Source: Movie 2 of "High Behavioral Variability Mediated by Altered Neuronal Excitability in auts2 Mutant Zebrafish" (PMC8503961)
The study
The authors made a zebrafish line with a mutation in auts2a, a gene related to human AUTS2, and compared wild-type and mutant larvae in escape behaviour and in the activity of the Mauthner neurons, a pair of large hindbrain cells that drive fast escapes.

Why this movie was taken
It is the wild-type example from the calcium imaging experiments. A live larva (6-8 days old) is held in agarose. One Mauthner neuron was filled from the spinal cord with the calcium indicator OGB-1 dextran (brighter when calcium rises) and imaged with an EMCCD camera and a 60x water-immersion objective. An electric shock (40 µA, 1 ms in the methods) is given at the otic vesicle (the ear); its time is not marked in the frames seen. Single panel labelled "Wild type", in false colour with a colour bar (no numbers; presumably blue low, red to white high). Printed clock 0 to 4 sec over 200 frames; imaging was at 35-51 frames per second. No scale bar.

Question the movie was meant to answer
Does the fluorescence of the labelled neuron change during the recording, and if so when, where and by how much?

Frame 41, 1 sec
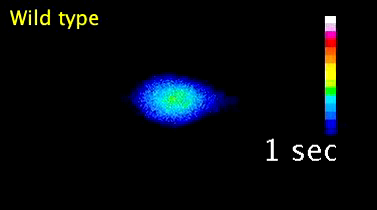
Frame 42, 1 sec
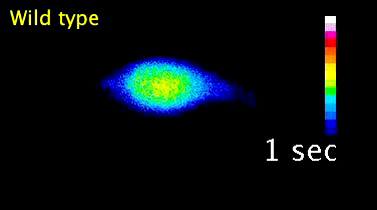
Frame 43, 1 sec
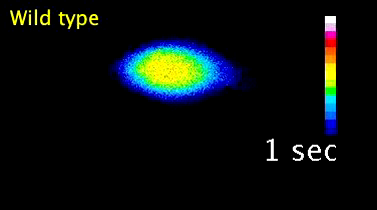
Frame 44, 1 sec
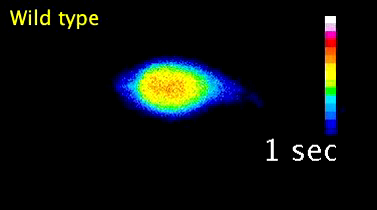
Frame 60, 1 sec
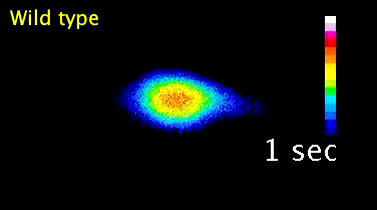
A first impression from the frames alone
Calcium rises at the soma margin first, and the centre catches up over tenths of a second. Seen: in frame 42 much of the soma's outer half brightens while the centre gains modestly. By frame 43 the interior is nearly flat. The centre then overtakes in frames 44 and 46 and is highest around frames 52 to 57, while the outer rim is already narrowing. Known: spike-driven calcium enters through the surface membrane, and buffered calcium diffuses slowly through a large cell. Inference: this may be inward spread in a living vertebrate escape neuron, resolved with a simple camera. Widefield light mixes depths, and frames 42 and 43 are displaced, so blur or tilt could exaggerate the early flat profile.

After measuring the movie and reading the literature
Escape neuron's centre lights up after its edge
In the one filmed response of one wild-type fish's giant escape neuron, the calcium signal filled the outer part of the cell body within about 75 milliseconds, while the middle took about 0.15 seconds to catch up and then stayed bright longer.

What could not be tested comes first. There is one responding cell and one trial, with no reference dye, nuclear marker or optical section, so the cause of this pattern is untested.

What is seen is clear. The wild-type Mauthner cell brightens abruptly at frame 42, one second into a recording of 40 frames per second. The outer zone had made 64% of its rise in that frame, 89% in the next and all of it by frame 44. The centre had made 31%, 56% and 81%, and drew level near frame 48. Fitted rise times are about 30 and 94 ms. In frame 42 the outer half of the soma's area rises evenly and the shortfall is confined to the middle. Later the order reverses: at frame 91 the core keeps 81% and the edge 52%.

The main danger is the jolt, because the lag fades as the cell returns to place. None of 10 later moved frames shows a comparable central deficit; their core-minus-outer index shifts by -0.025 to +0.074, against -0.33 to -0.14 in frames 42-45. Movement does dim things: frame 60 loses 0.094 in the core, but 0.069 outside as well. Fits allowing shift, stretch, rotation and blur leave the deficit, and so does adding an out-of-focus halo, although the same fit absorbs 2 of 2 simulated defocus cases. Alignment by outline gives the same lag, and four sides of the rim rise together. The jolted mutant cell dims evenly; its weak later rise does not repeat the pattern. Edge sharpness is weaker evidence than I first thought. A different optical section coming into focus is not excluded.

Calcium entering at the surface and reaching the middle later is the best reading. Whether the nucleus causes the delay is open. A bounded slow centre favours it, but an estimate from the paper's soma volumes makes plain diffusion fast enough, and one uncaging study saw no delay at the nuclear envelope.

The source paper's calcium figures plot whole-cell signals only, and its text and extra figure do not mention spread. The nearest paper opened reports sub-membrane to nucleus ordering in cultured hippocampal neurons. What remains new is one instance in a live escape neuron. The raw trials behind Fig. 5 (68 wild-type, 10 larvae) could test it by plotting rings instead of whole-cell averages.

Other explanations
1. Lateral movement, blur or shape change (about 0.04). For: frames 42-46 are displaced, and displacement decays with the lag. Against: 0 of 10 later moved frames reproduce it; fits with gain, blur, rotation, stretch and shear leave -0.06 to -0.07 of plateau in frames 42-44, and +0.01 to +0.02 in 7 of 7 moved control frames.
2. Focus shift or roll (about 0.10). For: depth is unseen, the cell sits off its resting place for a second, and edge steepness changes between early and late frames. Against: adding a broad out-of-focus halo to the fit removes none of the deficit (-0.064, -0.070, -0.060 in frames 42-44), while the same fit absorbs 2 of 2 simulated defocus cases (-0.001, 0.000); the rim rises evenly on four sides. A different optical section of the cell coming into focus is not modelled.
3. Display curve or saturation alone (about 0.03). Against: at core 0.80 the outer zone is 1.04 on the rise and 0.58 on the fall. Saturation may still shorten the apparent outer rise.
4. Smooth inward diffusion with no nuclear delay (about 0.35, inside the 0.83). Fits the estimated rate; not separable from a nuclear delay here.
5. Store release or late spikes in the centre: untested.

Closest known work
Nearest opened: PMC9795003 (passages). Cultured hippocampal neurons, Fura-2 at 30 Hz: calcium rises in dendrites, then sub-membrane, central and nuclear zones; peak flux at 0.2 s near the membrane and 0.6 s in the nucleus. Same order. New here: a Mauthner cell in a live larva, one brief shock, delay of about 0.1 s; but no nuclear marker.
PMC4072984 (passages): leech Retzius soma, transient reaches the centre at 54% of the shell amplitude, peak time similar at 100 ms resolution.
PMC1950097 (passages): uncaged calcium crosses the hippocampal nuclear envelope with no measurable delay; speaks against an envelope barrier.
PMC8019725 (passages) and PMC13550772 (passages): Mauthner cell, but the passages read give no spread of calcium within the soma.
Unopened leads: O'Malley 1994, Takahashi et al. 2002, Sala and Hernandez-Cruz 1990. From memory only, early confocal work on zebrafish Mauthner cells may already show this.

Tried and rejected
Lateral motion: rejected, 0 of 10 moved frames mimic it. Simple defocus halo: rejected, with 2 of 2 simulations absorbed. Dependence on intensity-based registration: rejected. One-sided tilt: unlikely. Static display or saturation curve: rejected by the rise/fall loop. Mutant as a second response: rejected, slow and weak. Edge sharpness as a main argument: downgraded, since only frames 42 and 44 are clearly steeper than baseline. Plateau-area ratio as a mutant control: too noisy to use (0.40-0.53). First colour-bar read missed the bar and was redone.

